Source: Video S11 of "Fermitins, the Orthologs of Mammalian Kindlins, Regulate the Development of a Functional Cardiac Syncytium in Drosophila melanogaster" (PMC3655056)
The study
The authors ask what the two Drosophila Fermitins, Fit1 and Fit2 (orthologs of the mammalian integrin-binding protein Kindlin-2), do in heart muscle cells. They use RNAi in the heart and a Fit1 deletion, and examine the structure and beating of the adult heart.

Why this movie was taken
It shows the heart of a fly carrying Fit1Δ161, a deletion of about 1.7 kb in the Fit1 gene, with no RNAi named in the caption. It belongs to a set that also includes w1118 controls and Fit1Δ161 flies carrying a Fit2 RNAi construct, with or without the heart driver Hand-Gal4. Flies for this assay were females 5-7 days old; the ventral abdomen was opened in artificial haemolymph to expose the heart, filmed over segments A2 and A3. Single greyscale video view, with no fluorescent marker described. This is the direct view, not the frame-subtracted 'movement movie'. A representative 10 s sequence, 300 frames (about 30 per s). No scale bar; the orientation of this view is not stated.

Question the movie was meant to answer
How does the heart beat in a fly with the Fit1 deletion, in rate, extent of contraction and coordination between regions?

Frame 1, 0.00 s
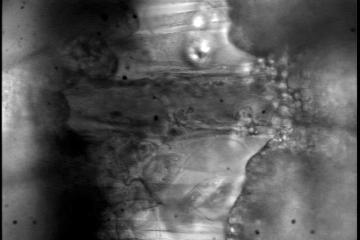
The adult fly heart is a contractile tube, here crossing the opened abdomen as a long band between two roughly parallel walls. Its wall is a single layer of cardiomyocytes that face each other in pairs across the lumen; their mostly circular myofibrils squeeze haemolymph along it, and in adults a layer of longitudinal fibres overlies them ventrally (PMC4482443, PMC10744189). The beat is myogenic, so it can continue after dissection in artificial haemolymph. The large rounded cells flanking the tube are probably pericardial nephrocytes, which filter haemolymph, and the refractile droplets clustered over one end are probably fat-body lipid. The thin dark winding line beside the heart may be a trachea.

Fermitins bind integrin β tails and help link the extracellular matrix to the actin cytoskeleton; in muscle, such adhesions anchor myofibrils and transmit their force. This fly carries the Fit1 deletion, but no Fit2 knockdown is named, so Fit2 may cover for the loss. The test is whether the walls still shorten fully, regularly and together.

At this moment the heart has kept its gross tubular form, with no local pinch. Fine lines run along both walls and granular material is folded beside one of them, as if tissue were gathered by a tube that is drawn in, which hints at contraction. A single frame cannot fix the phase of the beat, and says nothing yet about rate or coordination.

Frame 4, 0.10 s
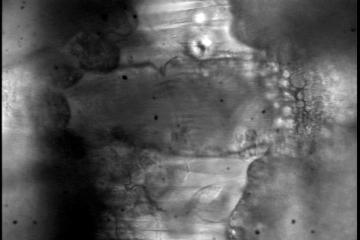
The heart relaxes and widens: the cardiomyocytes' circular myofibrils lose tension and both walls move outward. They pass through a blurred, intermediate position, then stand about 1.7 times as far apart in the middle of the tube, so the movie opened on a contracted heart. The lumen outline is hard to read there, so the residual gap does not by itself show weak systole.

Relaxation this fast, within about 0.1 s, probably combines calcium removal from the myofibrils with elastic recoil of the wall and the pull of its suspensory alary muscles and matrix; in pupae without alary muscles the lumen fails to open although the rhythm persists (PMC10744189). Fermitin-integrin adhesions may support that coupling, and without Fit1 the walls still spring open.

A notch in one wall may be an ostium, the valve through which haemolymph refills the heart. While the wall is still moving, at 0.03 to 0.07 s, the notch shows as two limbs reaching into the lumen with a cleft between them; by 0.10 s its lips meet in a V. Haemolymph may therefore enter during the fast widening itself, though a change of depth could alter this view and inflow is not visible.

Both walls open in the same interval with no obvious lagging region. One relaxation gives no rate or regularity.

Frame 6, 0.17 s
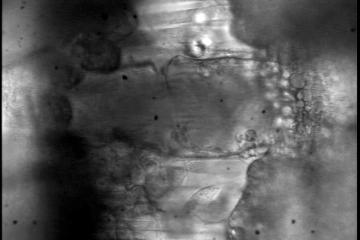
The heart is now close to full diastole and is probably still filling. Its walls, which sprang apart in the previous interval, creep only slightly farther out, so the fast phase of relaxation is over and the cardiomyocytes are near their resting length. The main event is at the notch: its two lips, pressed together in a V at 0.10 s, part again and leave a gap, while a thin flap extends from one lip into the lumen. This strengthens its reading as an ostium.

Ostia admit haemolymph to the fly heart (PMC5044875), and their flaps are thought to work as passive inlet valves: lower pressure inside lets haemolymph push them inward, and systolic pressure shuts them. A second parting while the walls barely move suggests that inflow continues after the fast widening, with the brief closure between the two perhaps caused by recoil as the walls stop. No particles reveal flow, and the lips may also be shifting in depth. Pericardial cells at one end shift slightly toward the middle of the heart, probably tugged by attached tissue. Without Fit1, this segment still relaxes widely and its valve still moves; contraction strength remains untested.

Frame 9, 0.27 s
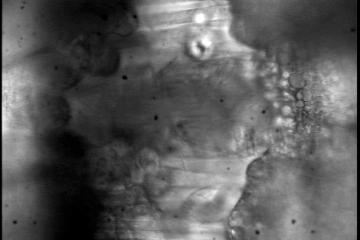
The heart ends its diastolic pause and begins to contract. Both walls hold their wide position through 0.23 s, then lose their sharp outlines together by 0.27 s, as they did while moving during relaxation. The nearby pericardial cells shift or blur too, probably pulled by the moving wall. The cardiomyocytes have probably just depolarised, with calcium entry and release starting myosin cross-bridge cycling. A change in depth could add to the blur, so the inward distance cannot yet be measured.

The ostium stays open until the walls move. At 0.20 and 0.23 s its lips stand at least as far apart as at 0.17 s, with the flap still reaching into the lumen; only at 0.27 s, with the wall in motion, does the cleft narrow and blur. That order fits a passive flap shut by rising systolic pressure rather than one closing ahead of the beat. By 0.23 s a granular cluster near the opposite wall has drawn out into a strand joining that wall. It may be the flap of the paired ostium, pushed inward late in filling.

Full opening lasted only about 0.13 s, and without Fit1 both visible walls start together. Systolic extent remains untested.

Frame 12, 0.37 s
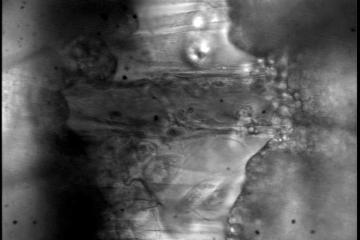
The heart completes the shortening phase of systole and then holds its contraction. Both walls move inward through 0.30 s, then become sharp by 0.33 s and barely move by 0.37 s, so most of the shortening takes under 0.1 s. In mid-tube, the walls draw in by roughly 40% from diastole, back to about the separation of the first frame. The myofibrils have probably reached a balance between cross-bridge force and the load from haemolymph and stretched attachments, before calcium falls.

Fine lines along the walls and the folded granular material near one of them are probably tissue, including ventral longitudinal muscle or valve flaps, gathered as the tube narrows. Droplets at one end are drawn inward too, showing that force reaches attached tissue.

Without Fit1, the cardiomyocytes can therefore contract substantially and in step on both sides. Outer walls do not reveal how completely the lumen empties, and comparison with controls is needed to judge any mild weakness. The heart has now passed from one held contraction, at 0.00 s, to the next, so a cycle takes a little under 0.4 s; one cycle cannot show regularity.

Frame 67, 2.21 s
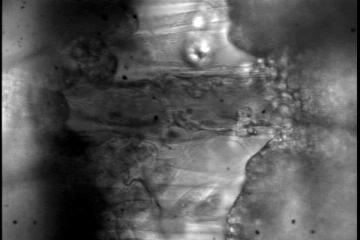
The heart repeats the same beat without visible loss of strength. Five contractions have followed the one at 0.37 s, at intervals of 0.34 to 0.39 s, or roughly 2.7 beats per second; the unevenness lies in how long the heart stays relaxed, with a short pause near 0.9 s and a longer one after it. In the latest cycle the walls are still drawn in at 1.87 s, move outward by 1.94 s, hold wide from 1.97 to 2.07 s, and are nearly closed again by 2.17 s. The contracted separation matches the first beat. The relaxed one is also close, although one wall stops slightly short this time, by a few percent of the width, so this heart neither dilates nor stiffens steadily over the interval.

The valve follows its sequence too. A cleft shows while the wall springs out, the lips nearly meet as it stops at 1.97 s, then part by 2.01 s and stay apart until the walls begin to move. This supports passive opening driven by filling and closure driven by systole.

Such timing probably reflects a steady pacemaker and calcium being cleared fully before each new contraction; variation of a frame or so per beat is small. Without Fit1, both walls still move in step, consistent with Fit2 maintaining force-bearing adhesions, though this fly alone cannot test that.

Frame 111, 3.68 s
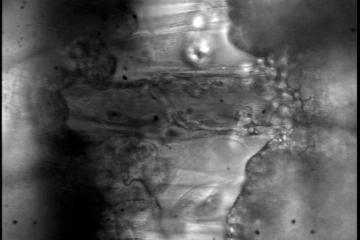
The heart is still in the same steady rhythm, again fully drawn in, with no sign of fatigue or of failure to relax. The latest contraction-to-contraction cycle takes about 0.37 s, and so does each of the four beats since 2.21 s, so the slight unevenness of the first beats has gone and the pacemaker looks regular.

Within this cycle the walls spread by 3.44 s, stay wide through 3.58 s and are mostly drawn in by 3.65 s, with the same excursion as before, about 40% in mid-tube. At the ostium a cleft again shows while the wall moves outward, the lips press together at 3.44 to 3.48 s as it stops, and they part by 3.51 s and remain apart to the end of the wide phase. Both steps of the valve thus follow relaxation repeatably.

The myofibrils probably keep a stable anchorage and a complete calcium cycle despite the Fit1 deletion. Fit2 compensation remains a plausible explanation, but a mild deficit can be judged only against controls.

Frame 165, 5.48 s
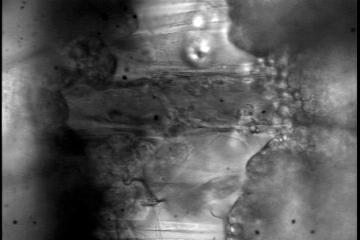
The heart keeps its rhythm while the tissue on one side of it is displaced. At about 5.0 s, within roughly 0.15 s, the presumed trachea kinks, an oval structure beyond it shifts toward the heart, and a rounded outline, probably a pericardial cell, becomes clearer beside the wall. These changes last through the whole following beat, so they are not part of the pulsation. The opposite side stays in place and in focus, which argues against a whole-field refocus. So sudden and sustained a pull suggests that an abdominal body-wall or visceral muscle shortened and dragged the tissue attached to it, though passive slippage in the dissection is possible.

The cardiomyocytes seem almost unaffected. The latest cycle takes about 0.36 s, five such periods fit this interval, and both walls again draw in together by about 40%. The near wall comes to rest only slightly closer to the midline in diastole, by 2 to 3% of the width. The ostial lips still press together as the walls stop and part later, now about 0.16 s after the walls spring apart rather than about 0.12 s. In this Fit1-deleted fly, the heart's pacing and contraction therefore appear to withstand a change in its surroundings, as expected for a myogenic beat.

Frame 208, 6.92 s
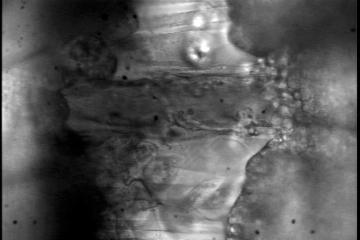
The tissue beside the heart slackens back while the heart keeps beating unchanged. The presumed trachea loses much of its sharp kink, and the oval structure and the rounded, probably pericardial, cell now lie farther from the heart wall. This displacement is already present before the latest beat and lasts through it, so it is separate from the pulsation. Because it runs opposite to the earlier shift, a body-wall or visceral muscle that shortened and has now partly relaxed becomes more likely than one-way slippage in the dissection.

The latest heart cycle again takes about 0.36 s, and four such periods fit this interval. Both walls open together, stay wide for only about 0.1 s and draw in again by roughly 40%, with the ostial flap extending inward during the wide phase. Despite the Fit1 deletion, cardiomyocyte anchorage, pacing and relaxation thus show no visible decline after nearly 7 s of beating.

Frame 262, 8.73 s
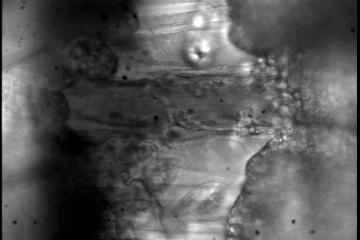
The heart is still beating at the same pace and depth. The latest contraction-to-contraction cycle takes about 0.37 s and five such periods fit this interval, although the beats between were not followed. Both walls spread together by 8.46 s, stay wide until 8.60 s and are drawn in again by 8.70 s, still by roughly 40% in mid-tube.

The ostial flap lengthens into the lumen from 8.49 to 8.60 s, and its lips begin to part, while the walls barely move. Late inflow probably pushes it, since wall motion alone would not. Early tension in the ostial muscle cells, or a focus shift, could contribute.

Beside the heart, the presumed trachea straightens further and the nearby rounded cell becomes less distinct; both changes outlast the beat, so the surrounding tissue is probably still settling.

Without Fit1, the cardiomyocytes thus keep a steady, coordinated beat in this segment, with no visible decline. Fit2 may suffice for force-bearing adhesions, but testing that needs the Fit2 knockdown flies.

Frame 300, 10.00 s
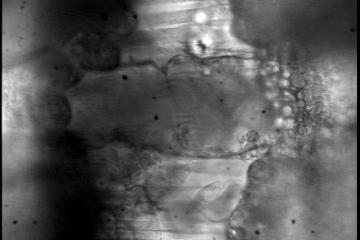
The heart ends the sequence early in diastole, still cycling about every 0.36 s, or 2.7 to 2.8 beats per second. Three such periods separate the contraction at 8.73 s from the latest held one at 9.83 s. The walls stay wide through 9.70 s, reach the contracted position by 9.77 s, hold it to 9.83 s, then spring back by 9.93 s. They narrow by about 40% again, and no visible stretch lags at this frame rate. The ostial notch shows its cleft as the wall moves out at 9.87 to 9.90 s, and the lips are pressed together again just after, with a thin flap below them.

The tissue beside the heart is pulled once more. From about 9.8 s the presumed trachea shortens and kinks and the oval structure's rounded outline emerges, and both persist into diastole, much as they did near 5.0 s. A second pull of the same kind makes an intermittently active body-wall or visceral muscle more likely than settling of the dissection. The heart relaxes through it on time.

In this fly, losing Fit1 leaves a regular, coordinated beat, compatible with Fit2 compensation. Subtle weakness still requires comparison with controls.

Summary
The adult heart is a myogenic tube: paired cardiomyocytes shorten their circular myofibrils to narrow the lumen, then relax so that it refills through ostial valves. The sequence opens with the heart drawn in (0.00 s). The walls spring apart by 0.10 s, stay wide to 0.23 s, and are drawn in again by 0.33 s, narrowing by about 40% in mid-tube.

The same beat repeats throughout: 27 contractions start between 0.29 and 9.74 s, with a mean period of 0.36 s (about 2.8 per second), no missed beat and no loss of excursion. In each relaxation examined closely, a presumed ostium shows a cleft while the wall moves out, presses its lips together as the wall stops, then parts them again and keeps them apart until the next contraction begins. Tissue beside the heart was pulled toward it abruptly at about 5.0 s, eased back from about 6.2 to 8.4 s, and was being pulled again from about 9.8 s, with little effect on the beat. The heart ends relaxing, at 10.00 s. Integrin adhesions probably still carry force, perhaps through Fit2, but no molecule is visible.

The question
The movie largely answers it for this one heart. Rate is clear: a sustained rhythm of about 2.8 beats per second, with beat-to-beat variation of about 3%, mostly in the length of diastole. Extent is substantial: the walls narrow by about 40% in mid-tube, rather less (about 30%) toward the narrower end, and each state keeps its width to within a few percent from first beat to last. Lumen emptying is unmeasured because these are wall positions.

Coordination looks normal within the visible stretch. Contractions along both walls and from end to end are centred within about 0.01 s of each other, although 30 frames per second would blur short conduction delays.

The study's companion recordings give a limited comparison. The w1118 control beats more slowly (period about 0.47 s) and no more regularly (variation about 5%), whereas the Fit1Δ161 heart with Hand-Gal4-driven Fit2 RNAi beats erratically, with pauses of up to about 1.8 s. That contrast fits Fit2 maintaining rhythm when Fit1 is lost, but it rests on one fly per genotype, and excursion was not compared, so mild weakness remains possible.

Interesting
1. The ostium seems to open in two steps, once during fast widening and again late in diastole, with a brief closure between. The second parting comes about 0.12 s after the walls spring apart in the first 4 s, but mostly 0.15 to 0.18 s after it from about 5 s onward. This could mean two phases of inflow, the later one slowing as the heart's surroundings change. I am fairly confident of the sequence but less of the mechanism, since depth changes with the beat. Tracer particles and faster imaging, with controls, would test it.

2. The first few beats are slightly uneven (intervals 0.38, 0.34, 0.39, 0.38 and 0.36 s); later ones vary about half as much. This could be minor pacemaker variability or settling. Confidence is moderate that it is real, but the difference is only about one frame and within the control's own variation. Longer, faster recordings with electrical or calcium readout in several flies would test it.

3. Tissue on one side was pulled toward the heart near 5.0 s, recovered over about 3 s, and was pulled again from about 9.8 s; it was also finishing a small recovery in the first second. A body-wall or visceral muscle contracting roughly every 5 s could do this, while the heart tolerates the load. I am confident of the movement, not of its source or rhythm. Wider and longer imaging, muscle silencing and controlled stretch in Fit1 and control flies would test it.

